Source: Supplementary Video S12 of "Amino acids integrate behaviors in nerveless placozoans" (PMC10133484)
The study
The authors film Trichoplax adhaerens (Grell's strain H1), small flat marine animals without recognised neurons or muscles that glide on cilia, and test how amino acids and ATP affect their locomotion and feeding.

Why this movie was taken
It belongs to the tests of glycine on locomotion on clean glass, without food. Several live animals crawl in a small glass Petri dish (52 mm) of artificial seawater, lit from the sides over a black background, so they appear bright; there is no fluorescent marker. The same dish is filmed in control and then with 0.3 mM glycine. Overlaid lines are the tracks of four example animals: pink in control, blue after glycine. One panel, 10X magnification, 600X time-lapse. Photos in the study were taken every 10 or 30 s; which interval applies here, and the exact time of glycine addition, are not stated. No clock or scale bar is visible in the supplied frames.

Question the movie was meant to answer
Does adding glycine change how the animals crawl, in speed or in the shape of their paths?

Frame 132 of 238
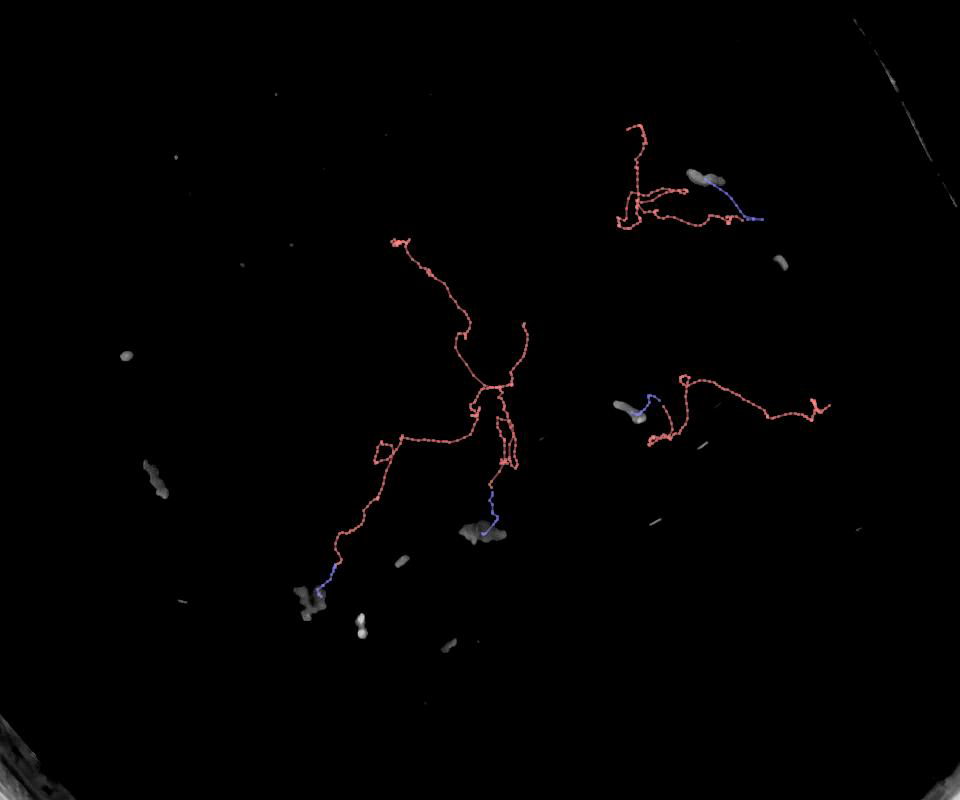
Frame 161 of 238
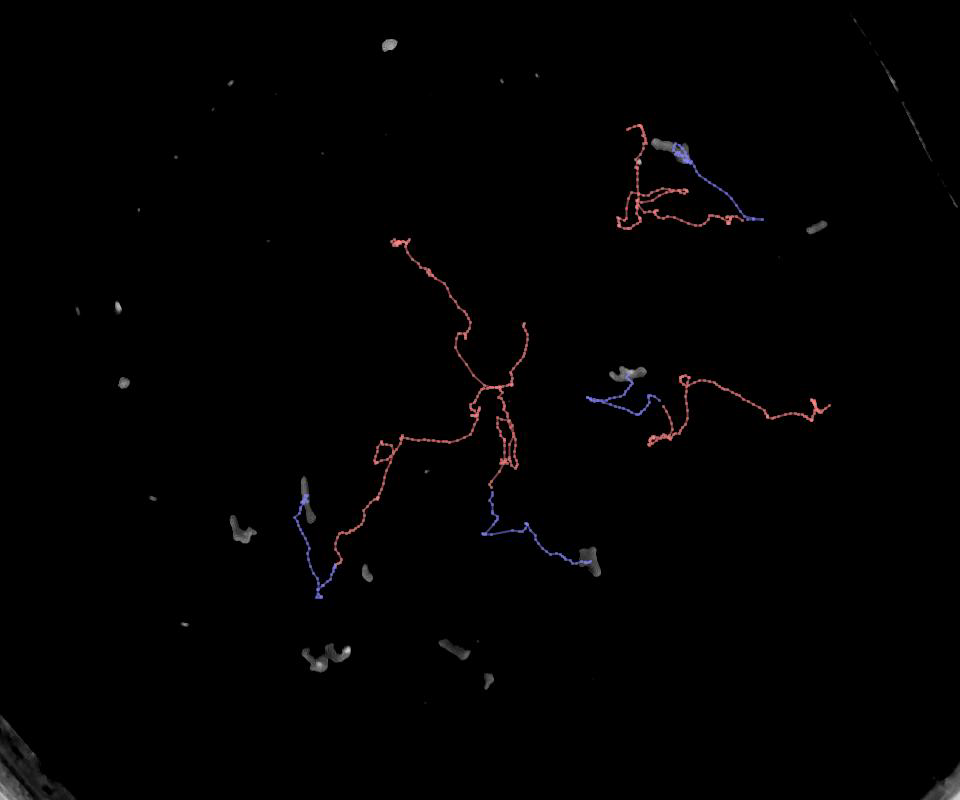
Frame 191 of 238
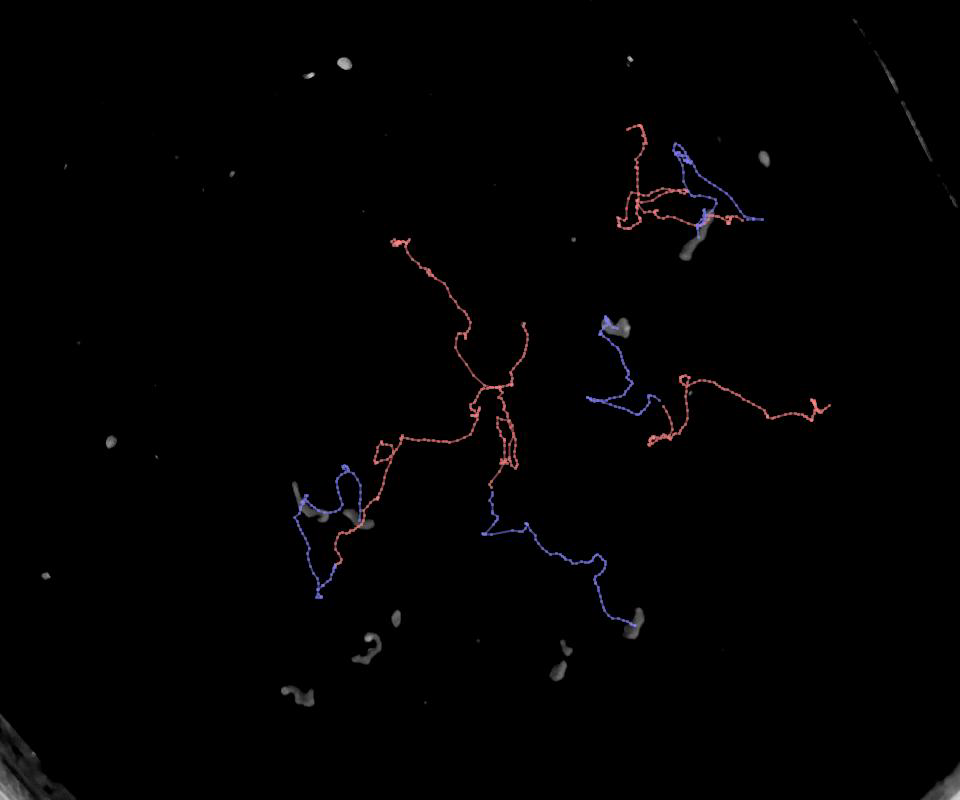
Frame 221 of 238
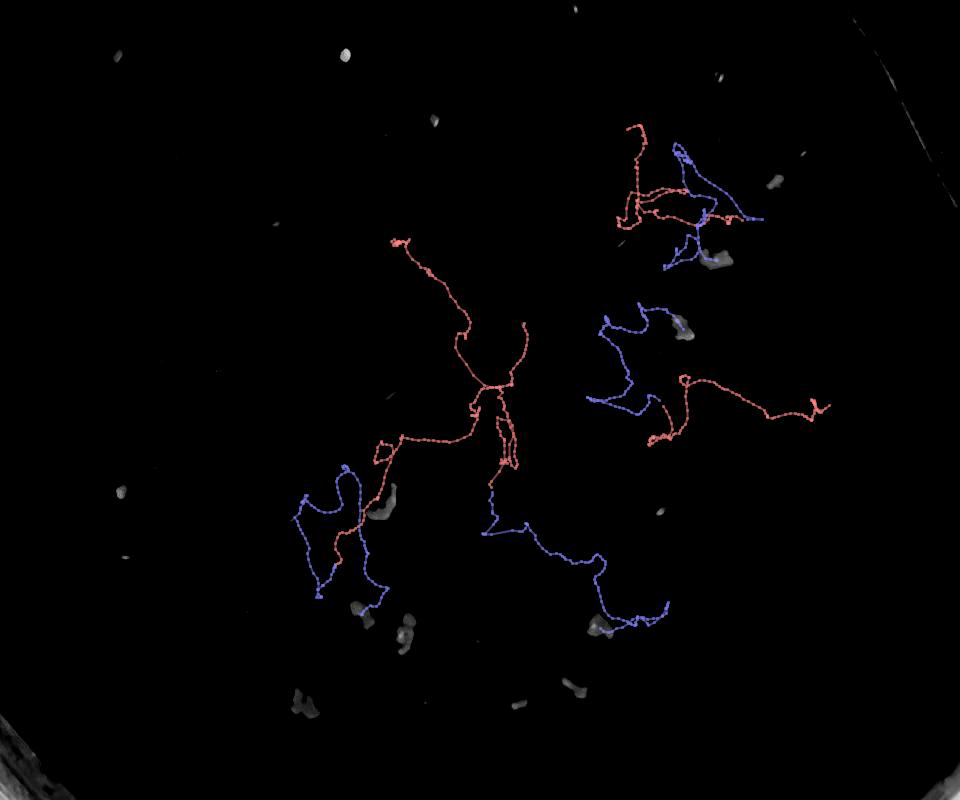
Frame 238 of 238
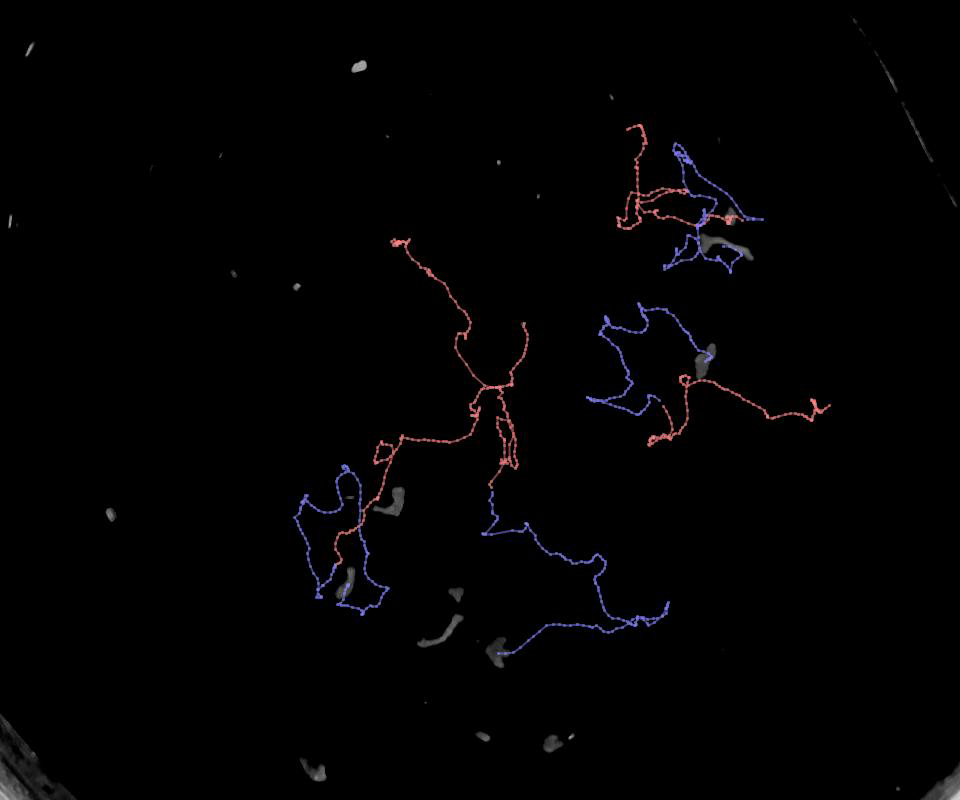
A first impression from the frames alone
One animal seems to alternate between a long strand and a compact body, and gathers up when near a small neighbour. In the sampled frames the animal is a long arc (184), a curl (191), a compact bright body (197), a U (211-217), compact and bright again (224), then bent and a long strand (231-238). The two compact states are about 27 frames apart, and in both the small animal lies against or close beside it. Two explanations make different predictions: an intrinsic slow contraction cycle would continue without a neighbour, whereas contact-triggered contraction would be locked to touches. Nerveless tissue that either keeps a slow whole-body rhythm or contracts when touched would be informative. Two cycles in one animal are not enough to choose, and identity before about frame 184 is less certain because it had just separated from a similar animal.

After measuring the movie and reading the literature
Strand-to-lump shape changes occur without neighbours too
One nerveless Trichoplax stretched into a strand and bunched up twice beside a small neighbour, but 22 of 34 comparably large shortenings counted in other animals happened well away from any neighbour, so touch is not needed, although one animal cannot show that touch has no effect.

What the tests do not deliver comes first. One animal with two deep shortenings cannot rule out an effect of touch, and the rhythm test is weak: on 71 frames it finds a strong 26-frame cycle only 54% of the time. Nothing here tests cause or mechanism.

Trichoplax has no muscles or neurons, so a body that gathers when touched, or on a clock, would matter. The first reader saw one glycine-treated animal go from strand to lump twice beside a small neighbour. That observation is real. Its extent falls from 65 px (frame 184) to 20 (197), returns to about 44 (218), falls to 21 (224) and rises to 59 (235), while it brightens when short. Thresholds matter little, and consecutive frames settle its identity.

Touch is not consistently followed by shortening in this animal. The first shortening comes before contact at frame 200, after which the body lengthens; the second follows contact at 218. A weaker gathering at 175-177 had no body within 33 px. Extent and gap correlate weakly (rho 0.27, circular-shift p 0.22).

Is a neighbour needed at all? I counted shortenings of at least 1.8-fold in other animals. Of 34, 22 kept all neighbours beyond 25 px, in 17 of 55 tracked stretches over four movies; 19 of the 22 had no glycine or GABA. The main dish alone is thinner: 2 of 5, both from one animal, although viewing shows two more without any animal near, their false neighbours probably being the drawn track. My earlier 31-of-35 count mixed in shallow changes and a stretch of the focal animal, and is withdrawn as main evidence.

Some results go the other way. The focal 3.2-fold shortening exceeds all 34. Main-dish comparison animals did not reliably brighten as they shortened, so the match is in length. Contact onsets gave 10 of 18 shorter bodies six frames later, none significant, with small samples.

A clock is not shown: intervals were 22 and 26 frames, and the spectral test gave p 0.50 and 0.44.

The source paper says animals on clean glass constantly change shape. Its Fig 8, for this experiment, shows paths only; Figs 1, 2 and 4 show outlines, path oscillations and feeding-type area cycles. Smith 2015 already described shape change and folding without food. What remains new is a count, not a behaviour. Ordinary shape change near an unneeded neighbour is the best reading, at about 80%.

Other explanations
Touch-triggered shortening, about 10%. FOR: the second event follows touch (218) by about 5 frames (45 to 21 px). AGAINST: the first precedes touch and after touch at 200 the body lengthens, 25 to 39 px; the onset at 215 (gap 5 px) gives 39 to 31, so A is mixed. Extent change is +0.6 px/frame at gap 5 px or less and -0.9 otherwise; rho 0.27, circular-shift p 0.22. The strongest positive lag tested has extent leading gap by 6 frames (r 0.60), but -0.63 at the opposite +12 lag; both series are strongly autocorrelated. A response to approach at 8-20 px without touch is not excluded.
Intrinsic regular clock, about 8%. FOR: intervals 22 and 26 frames in A; 22 intervals in other stretches had median 20.5, quartiles 16-24 (one of those stretches is A's earlier life). AGAINST: AR(1) spectral test p 0.50 and 0.44, autocorrelation 0.12 at 26 frames. Power is only 54% at amplitude 2x noise and 11% at 1x, so no-rhythm is not proven.
Feeding-like cycle on clean glass, about 2%: the paper says such cycles occur occasionally in control (Fig 4B), but those are expansions with a pause; A's long state is a thin strand.
Glycine: not necessary (19 of 22 isolated events lack it); an effect on frequency was not tested.
Segmentation or identity error: rejected.

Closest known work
PMC4558020 (Smith 2015, opened by passages) is the nearest: without food, animals spend much time gliding, rotating, changing overall shape and folding. Same: the behaviour. Left as new: only the counts of shortening against neighbour distance, a measurement rather than a new behaviour.
PMC10133484 (source, opened): same animals, constant shape change and path oscillations; differs in measuring paths.
PMC10089153 (opened by passages): ordered, rotating and disordered states; disorder in large animals is linked to shape changes. Differs: no neighbours.
PMC8864292 (opened by passages): elongated bodies and aggregates of 2-15 animals on dense food. Differs: food-dependent grouping, no touch response in the passages read.

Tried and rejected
Earlier count withdrawn as main evidence: 31 of 35 minima beyond 25 px mixed in shallow minima, and one of its 13 stretches was A's own earlier life (143-157, touching a similar animal). Requiring depth like A's gave 2 of 6 isolated, then 2 of 5 after removing A.
Touch-locking and rhythm were tested and not shown.
Identity swap and threshold artefact rejected.
Failures: a check memory error; a check split fails after about 226; a check at 206-217; track overlay makes false neighbours.

